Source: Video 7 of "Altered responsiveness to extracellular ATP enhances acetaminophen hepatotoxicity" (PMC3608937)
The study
The authors use mice, the human hepatocytic line HepG2 and primary mouse hepatocytes to ask whether extracellular ATP, acting through purinergic P2 receptors, has a part in APAP-induced liver cell injury, and whether intracellular calcium is involved.

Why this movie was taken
It is one of a set comparing primary mouse hepatocytes with or without APAP, or with APAP plus a P2 blocker. Here the cells, on glass coverslips in Hepes-buffered solution, had 20 mM APAP for 6 h, then were loaded with 4 μM Fluo-4-AM, a calcium dye that is brighter when calcium rises. ATP (10 μM) was used as the stimulus. Single panel, time-lapse confocal, shown in a rainbow palette: the colours code Fluo-4 intensity, with dark blue as the dim background; no colour key is shown. Frame interval, moment of ATP addition and scale are not given for the movie; many frames are repeats.

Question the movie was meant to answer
Does the calcium signal in APAP-treated hepatocytes change when ATP is given, in which cells, and with what time course?

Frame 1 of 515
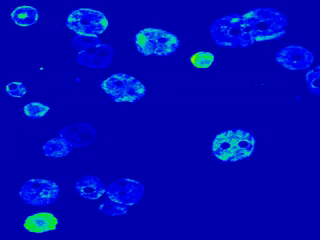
These are primary mouse hepatocytes, isolated from the liver and lying singly or in small clusters, after 6 h in APAP. Hepatocytes are known to oxidise APAP through cytochrome P450 to NAPQI, which depletes glutathione and damages mitochondria; injured cells can then leak ATP. In healthy hepatocytes, extracellular ATP acts on P2Y receptors, which through Gq, phospholipase C and IP3 release calcium from the ER, and on P2X channels, which admit calcium from outside. Pumps then clear it, often producing spikes or oscillations. The experiment asks whether this pathway still responds after APAP.

The cells look unstimulated, although the moment of ATP addition is not given. Most large cells have low, patchy Fluo-4 signal in the cytoplasm and rim, around dark round areas that are probably nuclei; one cell has two, as binucleate hepatocytes do. The reticular texture may partly reflect dye trapped in organelles. Resting signal differs greatly between cells: some barely exceed background, while two compact cells are much brighter. Those may be shrunken, injured hepatocytes with raised calcium, or another liver cell type. Because Fluo-4 intensity also depends on dye loading and cell thickness, each cell's own change over time will be more informative than this baseline ranking.

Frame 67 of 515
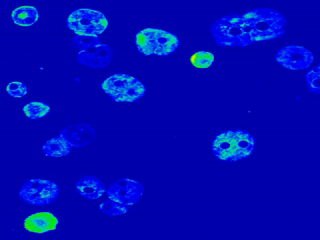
The hepatocytes stay at rest: no cell shows a calcium spike or a wave crossing its cytoplasm, and the signal does not pass between touching neighbours. The two compact bright cells hold their high Fluo-4 level and the faintest cells remain near background, so these differences look like steady ones in calcium or dye content. For most of the interval every cell fades slightly and together, which points to bleaching or a slow focus drift more than to pumps acting in all cells at once.

Near the end, nearly all cells brighten in one abrupt step, from one scan to the next, and then hold. The cytoplasmic texture is redistributed and several probable nuclei stand out more sharply, including two in the large central cell, suggesting that it too is binucleate. The bright strip along the edge of the large paired cells weakens and the isolated binucleate cell dims a little instead. A step shared by separated cells, with nuclear outlines sharpening rather than filling, fits a focus shift better than ER calcium release, which would be expected to start cell by cell. Solution being added to the dish could jolt the focus this way, but that is a guess. Either ATP has not yet arrived or these cells have not yet responded.

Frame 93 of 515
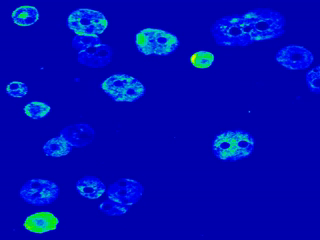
The hepatocytes remain at rest for nearly all of this stretch. No cell shows the rapid rise through the whole cytoplasm expected if P2Y receptors had triggered strong IP3-driven ER release, and no wave passes between touching cells. The two compact bright cells stay high and the faint cells stay low, so the differences between cells look like stable properties, either of calcium level or of dye content.

At the very end, three cells that do not all touch gain signal together: the small dim cell wedged beneath the large upper hepatocyte acquires brighter cytoplasmic patches, the smaller cell of the dim left-hand pair brightens on the side facing its partner, and the single cell beside the lower cluster rises slightly. Most other cells hold steady at that moment, so a focus change explains it poorly, and this is probably the first weak calcium release in the most sensitive cells. A real ATP response should persist or grow there. Whether the other APAP-treated cells can respond is still unknown.

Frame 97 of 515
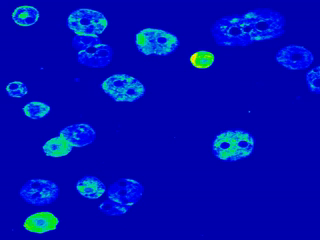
A subset of the hepatocytes now raises its calcium, the first convincing response in the movie. In the left-hand pair, the smaller cell brightens through its whole cytoplasm, most strongly on the side touching its partner, while the partner gains a weaker, patchy signal. The single cell beside the lower cluster also rises, and its nuclear area fills in, as expected if calcium passes through nuclear pores. The compact bright cell near the large paired hepatocytes climbs further, so its Fluo-4 was not saturated. Under the uppermost hepatocyte, the small dim cell keeps its recent gain and the larger dim cell starts to show brighter patches.

The isolated binucleate cell rises only slightly and most others barely change, so a focus shift is a poor explanation. The cells that had just begun to brighten are among those now rising, which supports a true onset there. ATP has probably arrived, acting through P2Y-driven ER release, P2X entry or both, although spontaneous activity is not excluded. The pair could be sharing signal through gap junctions, but no order between them is resolved.

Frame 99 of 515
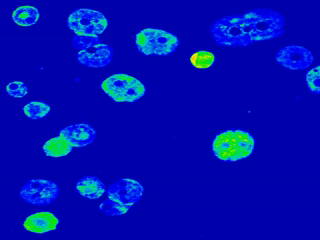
Calcium is rising in more of the hepatocytes, and the strongest response now comes from the isolated binucleate cell, which had barely begun a moment ago. Its whole cytoplasm brightens and both nuclei fill in partway, consistent with calcium entering through nuclear pores. The large central binucleate cell and the cell at the field edge rise too, but their nuclei stay largely dark. The smaller cell of the left-hand pair climbs until its nucleus no longer stands out, and in its partner the probable nucleus now exceeds the cytoplasm. The larger dim cell under the uppermost hepatocyte also responds, weakly but clearly.

In the two touching cells of the lower cluster, calcium rises first at one side of each cell while the opposite side stays at rest, the first sign of a front within a cell. Because most of the new responders do not touch one another, a shared stimulus in the bath, most likely ATP, explains them better than gap-junction spread. The staggered onsets probably reflect differences in receptor number, IP3 threshold or APAP injury. The uppermost hepatocyte, the large upper-right pair and its single neighbour remain almost silent.

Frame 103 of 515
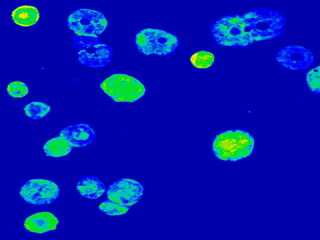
The calcium response is recruiting most of the hepatocytes, with each cell on its own schedule. In both touching cells of the lower cluster, the rise that began at one side now crosses to the other within about two scans, a calcium front moving through the cytoplasm. Such fronts are known in polarised rat hepatocytes, where ATP-evoked waves start near the canalicular pole because IP3 receptors cluster there (PMC4250053); whether isolated, APAP-treated cells keep that polarity is not shown here.

In the large central binucleate cell the cytoplasm rises first and both nuclei then fill in, so its dark nuclei earlier marked a lag rather than exclusion. The isolated binucleate cell goes further, its signal now peaking over the nuclear region, probably because calcium enters through nuclear pores and Fluo-4 often reads brighter in nucleoplasm. The small left-edge cell, the compact corner cell and the large lower-left cell climb steeply.

One partner of the upper-right pair, almost silent before, now rises while the other barely changes, so gap-junction spread there is at best slow. The uppermost cell, the single cell beside it and the far-right cell stay quiet, although the dim cells touching the uppermost one have already responded. So many separate cells responding strengthens the case for bath ATP, and shows that many APAP-treated cells can still mobilise calcium.

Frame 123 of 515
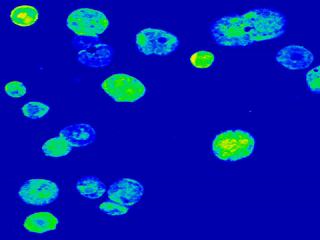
The calcium response now reaches the late hepatocytes while the early ones stay raised or slowly decline. In the upper-right pair, the first partner's nucleus fills in, and the other partner, nearly silent before, then raises its cytoplasm and, several scans later, its nucleus. The uppermost cell of the upper cluster repeats this cytoplasm-then-nucleus order, supporting calcium entry through nuclear pores.

The partner's delayed rise leaves gap-junction spread possible in that pair: IP3 or calcium could have passed across, or the second cell may simply respond later to ATP. The uppermost cell responds well after the two dim cells it touches, whose weaker signals are already levelling or falling, so contact did not synchronise that cluster.

Two cells behave differently from the rest: the far-right single cell and the second small left-hand cell climb slowly over many scans instead of jumping. A gradual rise could mean weak IP3 production or slow calcium entry. Both binucleate cells remain high, suggesting sustained elevation, perhaps from continued entry or APAP-impaired clearance, though ATP alone can also produce plateaus. The small left-edge cell and the large lower-cluster cell dim modestly, probably as pumps remove calcium.

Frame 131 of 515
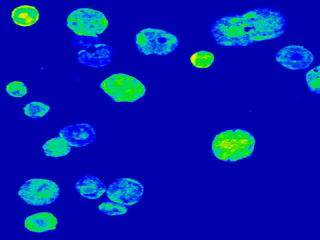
Most responding hepatocytes have settled into a sustained calcium elevation, with no second spike. The two binucleate cells and both partners of the upper-right pair hold their Fluo-4 signal, so release or entry of calcium is probably still roughly balancing its removal by pumps. The far-right single cell is still climbing: its cytoplasm has roughly doubled in displayed signal since before its rise began, while its nucleus lags far behind. This cell is therefore a late, slow responder, which could mean fewer receptors, a higher IP3 threshold or slow entry rather than rapid ER release.

The larger cell of the left-hand pair keeps more signal over its probable nucleus than in the surrounding cytoplasm. Its cytoplasmic calcium may be clearing ahead of nuclear calcium, although Fluo-4 often reads brighter in nucleoplasm. In the last view several lower cells dim at once, including the lowest cell, which has never responded, while the isolated binucleate cell brightens; such a joint change suggests the start of a focus shift rather than recovery. With no time scale, how long the plateau lasts is unknown.

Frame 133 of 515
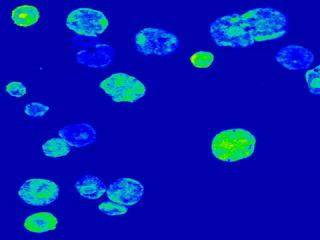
The upper and central hepatocytes all dim in one abrupt step, but this is probably not calcium being cleared. The large central binucleate cell loses Fluo-4 signal throughout its cytoplasm and nuclear regions, and the uppermost cell, the far-right cell, most of the upper-right pair and the larger cell of the left-hand pair dim too. SERCA and plasma-membrane pumps could lower calcium once release or entry slackens, but they would not be expected to do so in separate cells within a single scan.

The telling cell is the single one beside the upper cluster: it has shown no calcium rise at all, yet it dims as much as the responders. Textures also shift, and the bright strip along the upper-right pair returns. A change of focus therefore explains the dip best. The lower cells had already dimmed in the previous scan and are steady or partly recovered here, as expected if a brief disturbance began midway through one scan and reached the upper field in the next. The isolated binucleate cell remains high. The plateau is neither confirmed nor refuted by this view.

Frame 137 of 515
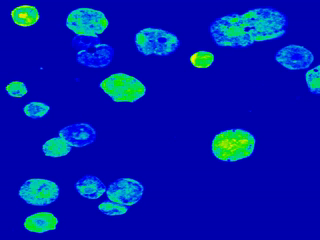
The hepatocytes keep their raised calcium, because the signal lost in the last view returns within one scan. The large central binucleate cell regains its Fluo-4 signal across cytoplasm and nuclear regions, and the larger cell of the left-hand pair recovers the signal over its probable nucleus. The small left-hand cells, the uppermost cell of the upper cluster and the far-right single cell brighten too.

The single cell beside the upper cluster, which never responded, also returns to its earlier level with sharper nuclear outlines. A dip and rebound shared by separate cells, including this one, is better explained by focus moving away and back than by pumps clearing calcium and a fresh ATP-driven release. The largest proportional gains are in the small and thin-looking cells, not in the strongest responders, so nothing here points to an oscillation. The isolated binucleate cell and most lower cells hold steady, which fits a plateau in which calcium supply still balances removal.

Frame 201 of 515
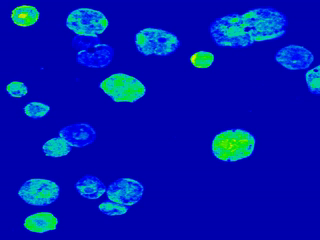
The responding hepatocytes now drift slowly down from their calcium plateau, with no new cell recruited and no second spike or wave. The uppermost cell of the upper cluster and the larger cell of the left-hand pair fall most, and the nuclear region of the uppermost cell loses about half its displayed signal, so calcium is probably leaving nucleus and cytosol together. The two dim cells beneath it fall by a similar proportion. Both binucleate cells decline only slightly and to a similar degree; the isolated one loses some of its strongest Fluo-4 signal over the nuclear region.

Because outlines and textures stay nearly constant, this fits slow calcium removal better than the earlier focus-related dip. The single cell beside the upper cluster, which never responded, keeps its signal unchanged throughout. That makes uniform photobleaching or dye loss a poor explanation for the fall in its neighbours, although either could act unevenly. Pumps are probably only slightly outpacing continued release or entry, either because the stimulus persists or because APAP-injured cells clear calcium poorly. Recovery to rest has not happened in most cells.

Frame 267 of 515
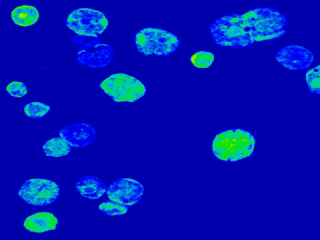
The hepatocytes continue their slow, uneven decline from the calcium plateau, with no second spike, wave or newly recruited cell. Fluo-4 signal falls most clearly over central, probably nuclear regions: the larger cell of the left-hand pair loses more of its central signal, the uppermost cell of the upper cluster shows a darker nuclear area again, and the two small left-hand cells dim inside while their rims persist. Calcium is probably draining from nucleus and cytosol together as pumps slightly outpace supply, whereas signal from dye in organelles changes less.

The isolated binucleate cell remains high and the large central one falls only slightly, while the far-right single cell fades more. Uniform photobleaching alone would not readily explain this difference, so it slightly favours cell-specific clearance over my earlier bleaching explanation. Unequal dye leakage, perhaps from APAP-damaged membranes, remains possible. Some cells therefore still appear unable to restore resting calcium, or are still being stimulated.

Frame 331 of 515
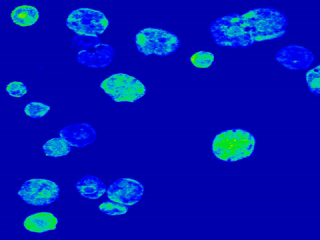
The hepatocytes keep sliding slowly down from their calcium plateau, with no new spike, wave or recruited cell. The far-right single cell, the slowest to respond, falls fastest, by about a third, and is now at or below the level it had before its rise. The isolated binucleate cell keeps only scattered spots of its strongest Fluo-4 signal over the nuclear region, yet stays far above its resting level. The compact bright cell near the upper-right pair and the large central binucleate cell fade modestly, while the lower cells change little.

The gradual decline, with stable outlines, fits pumps only slightly outpacing continued entry or release. APAP-damaged mitochondria could leave SERCA and plasma-membrane pumps short of intracellular ATP, but this movie cannot test that. The compact bright cell near the pair had itself responded, so calcium clearance can explain its fading. The single cell beside the upper cluster, which never responded and had held steady, now loses a little signal for the first time since the rise, so bleaching, dye leakage or slow focus drift is beginning to contribute.

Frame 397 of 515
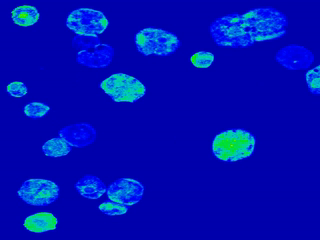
The hepatocytes continue their slow fall from the calcium plateau, with no new spike, wave or recruited cell, and recovery is clearly uneven. The far-right single cell and the larger cell of the left-hand pair keep little Fluo-4 signal beyond a thin rim and a few spots, probably dye in organelles. The upper-right pair also fades. The isolated binucleate cell loses only a little of its central signal and stays well raised, the large central binucleate cell becomes slightly patchier, and the small cell of the lower cluster holds most of its gain. The lowest single cell hardly changes, but it was bright from the start and never responded, so it is not evidence of a plateau.

The smaller cell of the left-hand pair remains brighter than its neighbour, but it was brighter at rest too, so this says little about gap-junction coupling. Pumps may have restored near-resting calcium in some cells, while persistent entry or poor clearance holds it up in others. The single cell beside the upper cluster, a non-responder, now fades by about a tenth, so dye loss, bleaching or drift accounts for part of the decline, and dimming alone does not prove recovery.

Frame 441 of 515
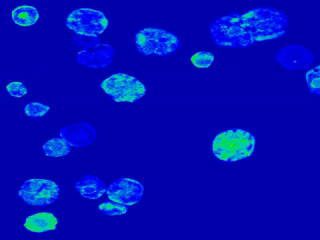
The hepatocytes remain in slow decline, with no new spike, wave or recruited cell and no renewed rise, so ATP-evoked release is either over or too weak to outpace removal. At the start of this stretch most cells lose about a tenth of their signal within a few scans, including the single cell beside the upper cluster that never responded; that shared step is more likely a small focus or illumination change than calcium clearance.

Apart from it, the compact corner cell keeps losing Fluo-4 signal across its interior, while its rim and a central spot persist. Calcium there is probably falling in the cytosol while dye held in a compartment or in the nucleus keeps its signal. The cell cut by the field edge also dims over its rounded, probably nuclear area, which still exceeds the surrounding cytoplasm. The larger cell of the left-hand pair keeps only a faint central signal, and the far-right single cell stays near background. The isolated binucleate cell fades slightly but remains clearly raised, and the lower cluster changes little. This unevenness still favours differences in calcium entry or pump capacity between cells, perhaps from unequal APAP injury, although bleaching and dye leakage cannot be separated from such small losses.

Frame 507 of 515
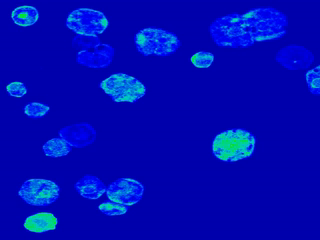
The hepatocytes fade only a little further, with no new spike, wave or recruited cell, so the calcium signal ends in a slow, incomplete decline. The smaller cell of the left-hand pair, the corner cell and the upper-right pair each lose slightly more Fluo-4 signal. In the cell at the field edge, the probable nucleus dims inside while its outline persists, which fits slow calcium clearance from the nucleoplasm, with dye in surrounding membranes changing less. The isolated binucleate cell remains raised, the lower cluster is steady, and the larger cell of the left-hand pair still keeps a faint central signal.

Most APAP-treated hepatocytes therefore responded, probably to bath ATP, with staggered rises and prolonged elevation; only the single cell beside the upper cluster and the lowest compact cell showed no clear rise. Continued entry or weak pumping could sustain the signal, but bleaching and dye leakage blur the decline. Without untreated or P2-blocked cells here, neither the long plateau nor the silent cells can be attributed to APAP, nor the response securely to P2 receptors.

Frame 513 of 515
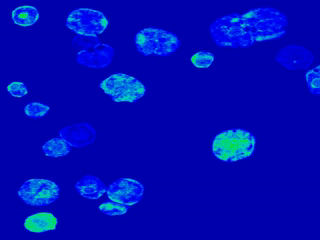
The hepatocytes show no measurable change in calcium over this last stretch: there is no spike, wave, new responder or further clear loss of Fluo-4 signal. The isolated binucleate cell and the lowest single cell remain bright, the far-right single cell and the larger cell of the left-hand pair remain faint, and touching partners still differ. Any remaining entry or release is therefore nearly matched by removal, or changes too slowly to see in so few real time points.

The small left-edge cell shifts very slightly while keeping its bright rim and mottled interior. It is probably rounded and loosely attached to the glass, so its small texture changes need not mean a calcium change.

The recording thus ends with recovery incomplete in some cells, and it cannot show whether they would eventually return to rest or whether their prolonged signal reflects APAP injury.

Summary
Hepatocytes sense extracellular ATP through P2Y receptors, which release ER calcium through IP3, and P2X channels, which admit calcium; pumps then remove it. Times are frame numbers, since the real interval is unknown. After APAP, no cell showed a calcium response until about frame 93; an abrupt shared brightening near frame 63 was probably a focus shift. From frames 93–99, Fluo-4 rose in the left-hand pair, the single cell beside the lower cluster, the two dim cells of the upper cluster, the upper compact cell, the isolated and central binucleate cells and the field-edge cell, while the lower-cluster cells began at one side. By frame 123, nearly all cells had been recruited. Most jumped within a few scans, but the far-right cell climbed slowly until about frame 140. Several nuclei filled after the cytoplasm.

Signal then held, apart from a one-scan focus dip at frames 131–135, and declined slowly without a second spike. By frame 513, the left-hand pair, corner cell and upper-right pair were near their pre-response levels, whereas the isolated binucleate cell, the lower cluster and the lower-left cell remained raised. Several cells ended below their start, including the single cell beside the upper cluster that never responded, so late bleaching, dye loss or drift contributes.

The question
The movie answers this largely. Calcium signal rises in most APAP-treated hepatocytes: frame 99 shows early responders against frame 92, and frame 123 shows later ones, including the upper-right pair, the uppermost cell, the corner cell and the lower-left cell. Only the single cell beside the upper cluster and the lowest compact cell show no clear rise. The time course is a staggered rise, then a slow decline, complete in some cells and incomplete in others (frames 331 and 513).

ATP is the likely trigger, but its addition is not marked. In the companion control movie, hepatocytes also respond one by one and then decline slowly, so neither feature by itself marks APAP injury; with suramin present, at least one cell still rises, more gradually. These few cells do not establish an APAP effect or P2 dependence.

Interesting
Nuclear signal lags the cytoplasmic rise. The isolated binucleate cell's nuclei trail by about one scan, and those of the upper-right pair by two or more (frames 103–116). The field-edge cell's nucleus exceeds its cytoplasm at 133 and 331. Calcium may enter through nuclear pores and clear slowly, which could affect transcription; nuclear IP3 receptors are an alternative source in hepatocytes (PMC3479951). I am fairly sure of the lag, less of slow clearance, because Fluo-4 differs between compartments. Fast imaging with nuclear- and cytosol-targeted sensors would test it.

Touching cells are not synchronised. The dim cells under the uppermost hepatocyte respond at frames 93–98, about 15 frames before the cell they touch. Gap junctions may be closed or lost after isolation or APAP, or thresholds may differ. Confidence is moderate; dye transfer or stimulation of one cell would test coupling. By contrast, within each lower-cluster cell calcium crosses from one side to the other between frames 98 and 103, like the polarised ATP-evoked waves known in hepatocytes (PMC4250053).

The lowest compact cell is bright throughout yet unresponsive, while the upper compact cell rises. The former may have high resting calcium from injury, or trapped dye. This is a guess from one cell; ratiometric Fura-2, a viability stain and a final ionophore calibration would separate these.

